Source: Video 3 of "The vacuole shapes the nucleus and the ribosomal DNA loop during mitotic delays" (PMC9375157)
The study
The authors arrest Saccharomyces cerevisiae before anaphase (mid-M), mostly with nocodazole, which depolymerises microtubules. They use microscopy to study the shape of the ribosomal DNA array (rDNA), already known to form a loop in this arrest, and of the nucleus around it.

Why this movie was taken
It follows many single nuclei in live, nocodazole-arrested cells spread densely on a slide; over 95% are mononucleated and dumbbell-shaped. Net1-GFP marks the rDNA; Hta2-mCherry (histone H2A) marks bulk chromatin. Panels, left to right: bright field, Net1-GFP (green), Hta2-mCherry (shown yellow), merge (Net1 green, Hta2 red). Widefield epifluorescence, one frame every 30 s; printed clock 00:00 to 29:00 (min:s). Scale bar 10 µm. Numbers 1-15 in the merge identify nuclei, which lie at different angles to the viewer; in the Hta2 panel an arrowhead marks nucleus 13 and an asterisk nucleus 15.

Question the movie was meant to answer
What shapes do the rDNA and chromatin take in individual arrested cells, and do these shapes and their overlap change with time?

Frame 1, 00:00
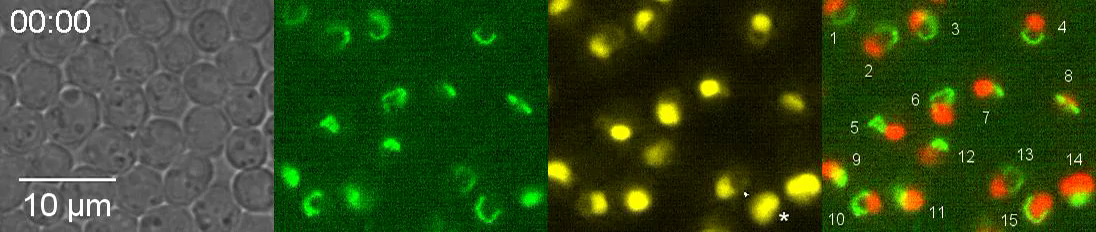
These budding yeast cells are held before anaphase, and the movie asks how the rDNA and the remaining chromatin are arranged inside each nucleus and whether that arrangement lasts. The rDNA is a tandem repeat array on chromosome XII that builds the nucleolus. Net1 binds it and, until anaphase, holds the phosphatase Cdc14 there. Yeast mitosis is closed, so the spindle normally pulls sister chromatids apart within an intact nuclear envelope. Without microtubules, unattached kinetochores keep the spindle checkpoint active and cohesin keeps sisters joined. Earlier work shows that the rDNA condenses into a loop in this state, with condensin's help.

Here the bulk chromatin forms one compact Hta2 mass per nucleus, with the rDNA mostly to one side. In nuclei 3, 4, 10 and 15 Net1 traces an open hook or horseshoe, in nucleus 6 an arch whose base meets the chromatin, and in 1 and 13 a fainter, blurred arc. The arc in nucleus 2 stands well away from the mass, across a gap holding only a faint Hta2 haze; this could be sparse chromatin, unbound histone or out-of-focus light. Net1 is a compact cap in 12, a bar overlapping Hta2 in 8, and in 5 a small triangle with a dimmer middle, probably a small loop. Some of these may be larger loops seen edge-on or from above, so one frame cannot separate true shape from viewing angle.

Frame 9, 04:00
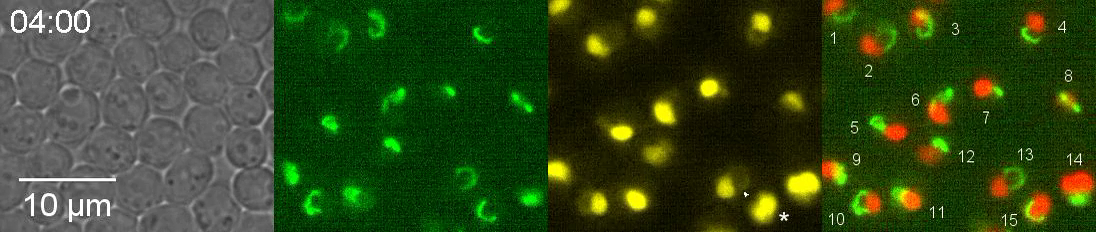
The arrest holds, but the rDNA and chromatin keep shifting within it, and in most nuclei the rDNA is starting to look shorter. Each numbered nucleus still has a single main Hta2 mass and Net1 stays concentrated on the rDNA, so none shows anaphase segregation or Net1 dispersal. The U in nucleus 4 loses one arm, and the hook in 15 shortens from about 4.3 to 3.3 µm while staying open. Across the 15 nuclei, the median traced Net1 length falls from about 2.3 to 2.0 µm, with total Net1 signal unchanged. So early and small a change could still be chance tilting, because loops 2 and 13 come into clearer view instead.

In nucleus 6 the Net1 arch narrows within about 90 s to a slanted streak and stays so, whereas its chromatin mass becomes oblong only from about 03:30. Since the two do not change together, one turn of a rigid nucleus does not explain both; the loop may have tilted or closed its arms first. With microtubules depolymerised, spindle pulling is an unlikely cause; passive nuclear movement or flexing is more plausible.

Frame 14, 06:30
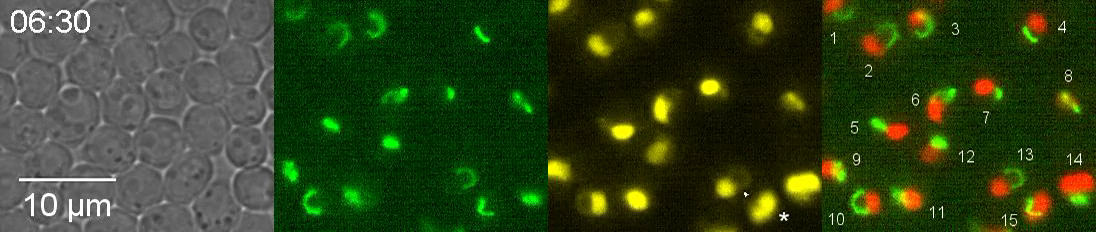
The arrest persists, with one main Hta2 mass per nucleus and Net1 still on the rDNA, but both compartments change shape and the rDNA continues to look shorter in many nuclei. The hook in 15 goes from a wide curve to a small angle, about 3.3 to 2.2 µm. In nucleus 5 the small hollow triangle gives way to a narrow bar within 30 s, by 04:30. The rDNA in 4 goes from a curve to a nearly straight bar by 05:30. Any one of these could be a loop tilting, but the median traced length over all nuclei is now about 1.7 µm, and tilting alone should lengthen as many loops as it shortens. Loops 2, 3, 10 and 13 still stand open.

In nucleus 6, one flank of the chromatin mass flattens by about 05:00, is notched by 05:30 and stays indented. Its rDNA remains at the same end as a narrow streak, so the mass itself probably deforms, perhaps pressed by a neighbouring body; a turn exposing an existing hollow remains possible. The chromatin in 15 also lengthens, with a slight waist.

The faint Hta2 signal is partly a rim: in 10 and 13 it outlines the Net1 arc, and in 5 it trails toward the rDNA. This probably includes histones on the rDNA itself, although GFP bleed-through could contribute.

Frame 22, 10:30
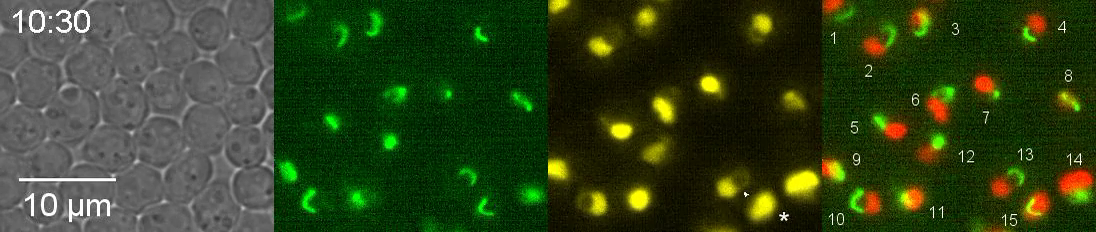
The arrest holds, with no sign of segregation or Net1 release, while more of the large rDNA loops tighten. The arc in 13 shrinks to a hook, from about 3.4 to 2.1 µm, the arc in 2 grows narrower, and the loop in 3 draws from a wide horseshoe toward a shallow curve. The rDNA rounds up in 12. The median traced Net1 length has fallen by about a third since the start, to 1.5 µm, while total Net1 signal per nucleus is little changed. The same Net1 is therefore packed into less projected length, which suggests real compaction of the array, although tilt still affects any single loop.

Nucleus 6 shows how mobile a loop can be: Net1 spreads at 07:00 from a slanted streak into a closed oval around a dark centre, still partly hollow at 10:30. Its chromatin becomes nearly twice as long as wide by 08:00 and tilts by 10:00, so the nucleus probably turns or bends. The rDNA in 11 shifts from beside the chromatin to largely overlapping it by 10:00, probably by rotation, as the two need not mix to overlap in projection.

In nucleus 10, the faint Hta2 rim still encloses a dark gap between rDNA and chromatin. Other work places the vacuole in the space under the rDNA loop in nocodazole-arrested cells (PMC10298490), so a vacuole is a good candidate; chromatin-poor nucleoplasm would look the same with these markers.

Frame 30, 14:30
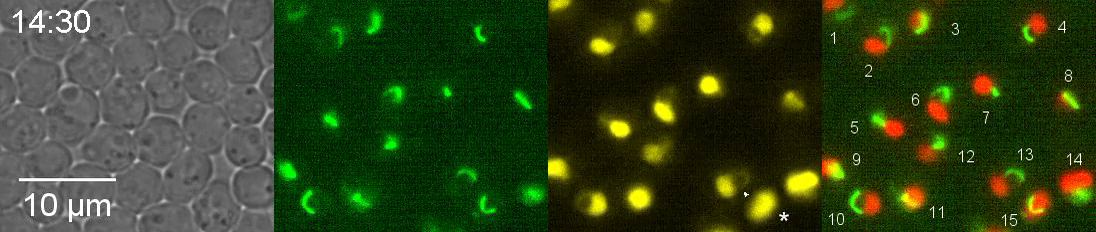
The arrest holds for another four minutes, with a single main Hta2 mass per nucleus and Net1 still on the rDNA, while the rDNA loop in nucleus 3 closes up. Its shallow curve thickens into a short, bright bar lying partly over the chromatin by 13:00–14:30, at about 1.7 µm less than half its starting length. This could be compaction of the array, a turn to an edge-on view, or both. Loop 10 keeps its arc, and the arc in 2 narrows further. Median traced Net1 length stays near 1.5 µm in this interval, so shortening pauses overall.

In nucleus 6 the chromatin, long and slightly waisted at 10:30, becomes a shorter, smooth oval by about 12:00 and stays so. Its earlier indentation was therefore not permanent, which fits either a pliable mass rounding up or a hollow turned out of view. Its Net1 arch remains, and faint Hta2 signal extends from the mass into the arch, keeping the loop visibly linked to the chromatin-bearing nucleus.

The hook in 13 flattens into a shallow arc and the rDNA in 4 alternates between a bent and a straighter bar, but neither regains its early length. Tilting or thermal bending can explain these quick changes of outline without microtubule pulling; it does not by itself explain why the lost length does not return.

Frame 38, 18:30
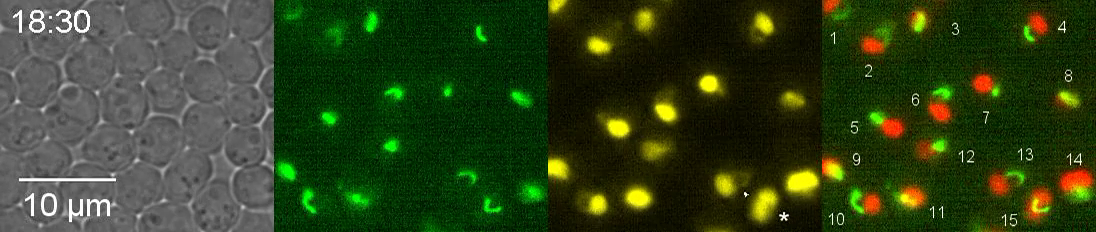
The arrest continues, with one connected Hta2 mass per nucleus and Net1 still on the rDNA, and the rDNA goes on shortening. In nucleus 3 the former horseshoe is now a thick rod almost wholly over the chromatin, and in 8 the long bar shrinks to about 1.2 µm. The median traced length is also about 1.2 µm, roughly half the starting value, while total Net1 signal and the area of most Hta2 masses have hardly changed. Loss of Net1 or shrinkage of the whole nucleus therefore does not explain it. The array is probably compacting along its length, with tilt adding scatter.

In nucleus 2, the arc becomes a dim, blurred patch after about 17:00. Its total Net1 signal is unchanged, so this loop has probably tilted or drifted out of focus rather than lost Net1.

Outlines still flicker: the rDNA in 4 switches between bar and slight hook within a minute, and the arc in 13 flattens to a slanted streak near 17:00, then curves again. The oval chromatin mass in 15 becomes longer and notched by 18:00, while its rDNA hook returns to an angle. Because the lobes stay joined, with no microtubules to pull, this is probably bending or a turned view, not segregation. In 12, the faint Hta2 tail toward the rDNA shortens into a wedge.

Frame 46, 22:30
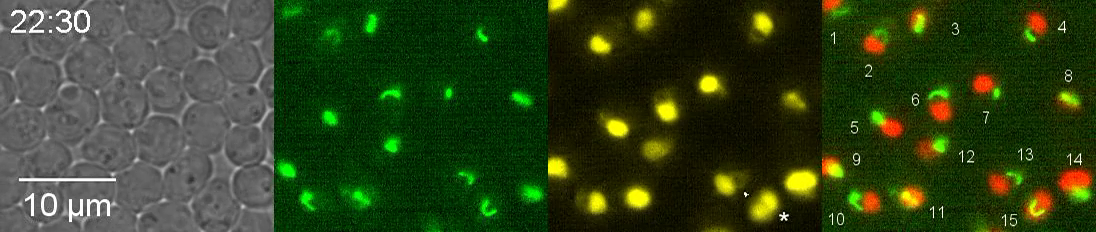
The arrest holds, with Net1 still on the rDNA and no chromatin mass separating, and most rDNA signals now stay short. The hook in 10 loses its open outline and becomes a compact comma, from about 2.3 to 1.7 µm, and the arc in 13 shortens and kinks. The median traced length levels off near 1.1 µm, about half the starting value. No Net1 release accompanies this, so it looks like compaction within the arrest rather than a step toward anaphase.

Nucleus 6 goes the other way. Its slanted oval of chromatin becomes rounder from about 20:30, and its Net1 arch looks broader and cleaner by 22:30. The faint Hta2 signal forms a hood around that arch, so the nucleus probably extends out to the loop, which is now seen more face-on. Turning of the nucleus would explain both changes, though the chromatin may also be rounding up. The arch is still smaller than at the start.

The rDNA in 2 regains a dim curved outline by about 20:00, which supports a loop that had tilted or left focus rather than lost Net1. The angle in 15 becomes a smoother hook over chromatin whose lobes remain joined. Viewing angle thus still changes nucleus by nucleus, on top of a shortening that most nuclei share.

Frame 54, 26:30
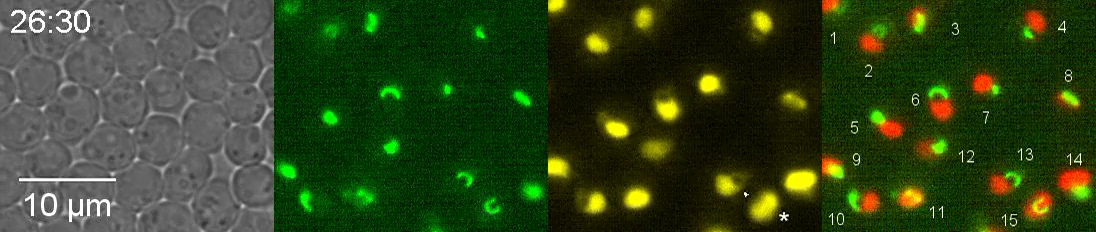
The arrest holds, with no chromatin mass splitting and Net1 still on the rDNA, while short loops keep changing outline. In nucleus 13, the short kinked rDNA arc opens into a hook by 26:30, though no longer than it was four minutes ago by its greatest span. A faint Hta2 rim follows it from the chromatin mass around a darker centre, clearest at 25:00 and 26:30. The rDNA thus probably runs along the edge of a gap, as in 10; this could be chromatin-poor nucleoplasm or a vacuole that the nucleus bends around, and neither marker decides.

In 6, the Net1 arch deepens into a horseshoe over chromatin that has become broader, with a flattened face toward the loop, so turning or bending continues. The hook in 15 curls into a small C over the chromatin, whereas the rDNA shortens in 4 and narrows to a comma in 10. Overall length is now steady, at about half the starting value, and no open loop has returned to its early size. Tilting or flexing explains the minute-to-minute outlines, but most nuclei have changed the same way since the start, which is better explained by gradual compaction of the rDNA.

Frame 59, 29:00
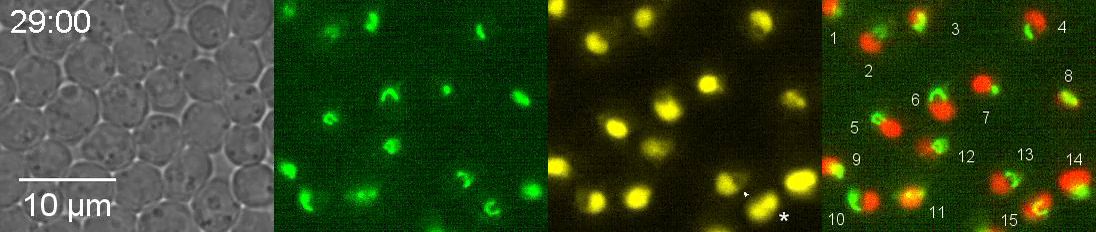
The arrest holds to the end of the movie, with no chromatin mass separating and Net1 still on the rDNA, and nucleus 5 shows a small loop again. Its rDNA, a small hollow triangle in the first four minutes and then a compact patch until about 27:00, becomes a ring with a dark centre at 28:00, which lasts to 29:00. The chromatin beside it stays oblong as the ring appears and rounds only at 29:00, so a turn of the whole nucleus is less certain; the loop may have tilted or opened, or come into focus. The patch in 12 also gains a slightly darker centre by 29:00, so a small focus change may help. Either way, some compact rDNA patches hide loops, so counting loops in single frames would miss some.

Elsewhere, the rDNA arch in 6 becomes more pointed, the hook in 13 kinks, and the C in 15 nearly closes at 28:00 and reopens while its chromatin lengthens without dividing. The rDNA in 11 spreads along the chromatin it overlies. In most nuclei the rDNA ends about half as long in projection as it began, with the same total Net1 and chromatin masses of similar size. The array has probably compacted over half an hour while loops and masses also turned and flexed.

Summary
Nocodazole removes the microtubules these yeast cells need to segregate chromosomes. The checkpoint and cohesin are known to hold sister chromatids together in this state, while condensin helps shape the rDNA into a loop. Throughout the 29 minutes, no bulk chromatin mass separates and Net1 stays concentrated on the rDNA, so no nucleus visibly enters anaphase. Within this stable arrest, the rDNA shortens in most nuclei. The median traced Net1 length falls from about 2.3 µm at 00:00 to 1.5 µm by 10:30 and 1.2 µm by 18:30, then levels off. Wide horseshoes in 3, 4 and 15 become a rod, a short bar and a small C, the arcs in 10 and 13 tighten, and the bar in 8 shrinks. Total Net1 signal and chromatin area change little, so loss of Net1 or shrinking nuclei does not explain it. Faster changes of outline ride on this trend: the arch in 6 becomes a streak by 04:00, an oval at 07:00 and a horseshoe by 26:30, and nucleus 5 goes from hollow triangle to patch and, at 28:00, a ring. Turning or flexing loops explain these reversals, but random turning should not shorten most loops together; gradual compaction of the array is more likely.

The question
The movie answers partly. The rDNA appears as arcs, hooks, horseshoes, bars, compact patches and, in nucleus 5, a ring. The bulk chromatin is a rounded, oval or notched mass, usually with the rDNA to one side (00:00). Both shapes change: compare nuclei 3, 4 and 15 at 00:00, 14:30 and 29:00 for the shortening rDNA, and the chromatin of 6 at 00:00, 08:00 and 22:30. Overlap changes too: the rDNA comes to lie largely over the chromatin in 11 by 10:30 and in 3 by 18:30, and more so in 15, whereas in 2, 4, 6, 10 and 13 it stays outside the main mass. Single-plane widefield views cannot separate mixing from rotation or tilt, so true three-dimensional shape and overlap remain unresolved.

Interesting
1. What shortens the rDNA? Stresses that inhibit TORC1, including starvation, are known to compact the rDNA of arrested yeast (PMC6721496), and heat dramatically shortens the loop (PMC7054013). Cells packed under a coverslip may run short of nutrients or oxygen, or suffer from light. I am fairly confident of the shortening, but its cause is a guess. Perfused medium, reduced illumination and 3D length measurements, with and without TORC1 or condensin function, would test it.

2. The rDNA and a faint Hta2 rim border a dark gap in nuclei 10 and 13 (13 at 26:30). Other work places the vacuole under the loop in this arrest (PMC10298490), so I favour a vacuole, but these markers cannot exclude chromatin-poor nucleoplasm; GFP bleed-through could contribute to the rim. Imaging a vacuole-membrane dye with nuclear-envelope and nucleoplasmic markers would decide.

3. Loops and masses also turn or flex from minute to minute, although nocodazole should have removed microtubules. Thermal motion, actin-driven cytoplasmic flow or shifting organelles could drive this. The motion is clear, its source a guess. Latrunculin, ATP depletion and fast 3D tracking would test it.

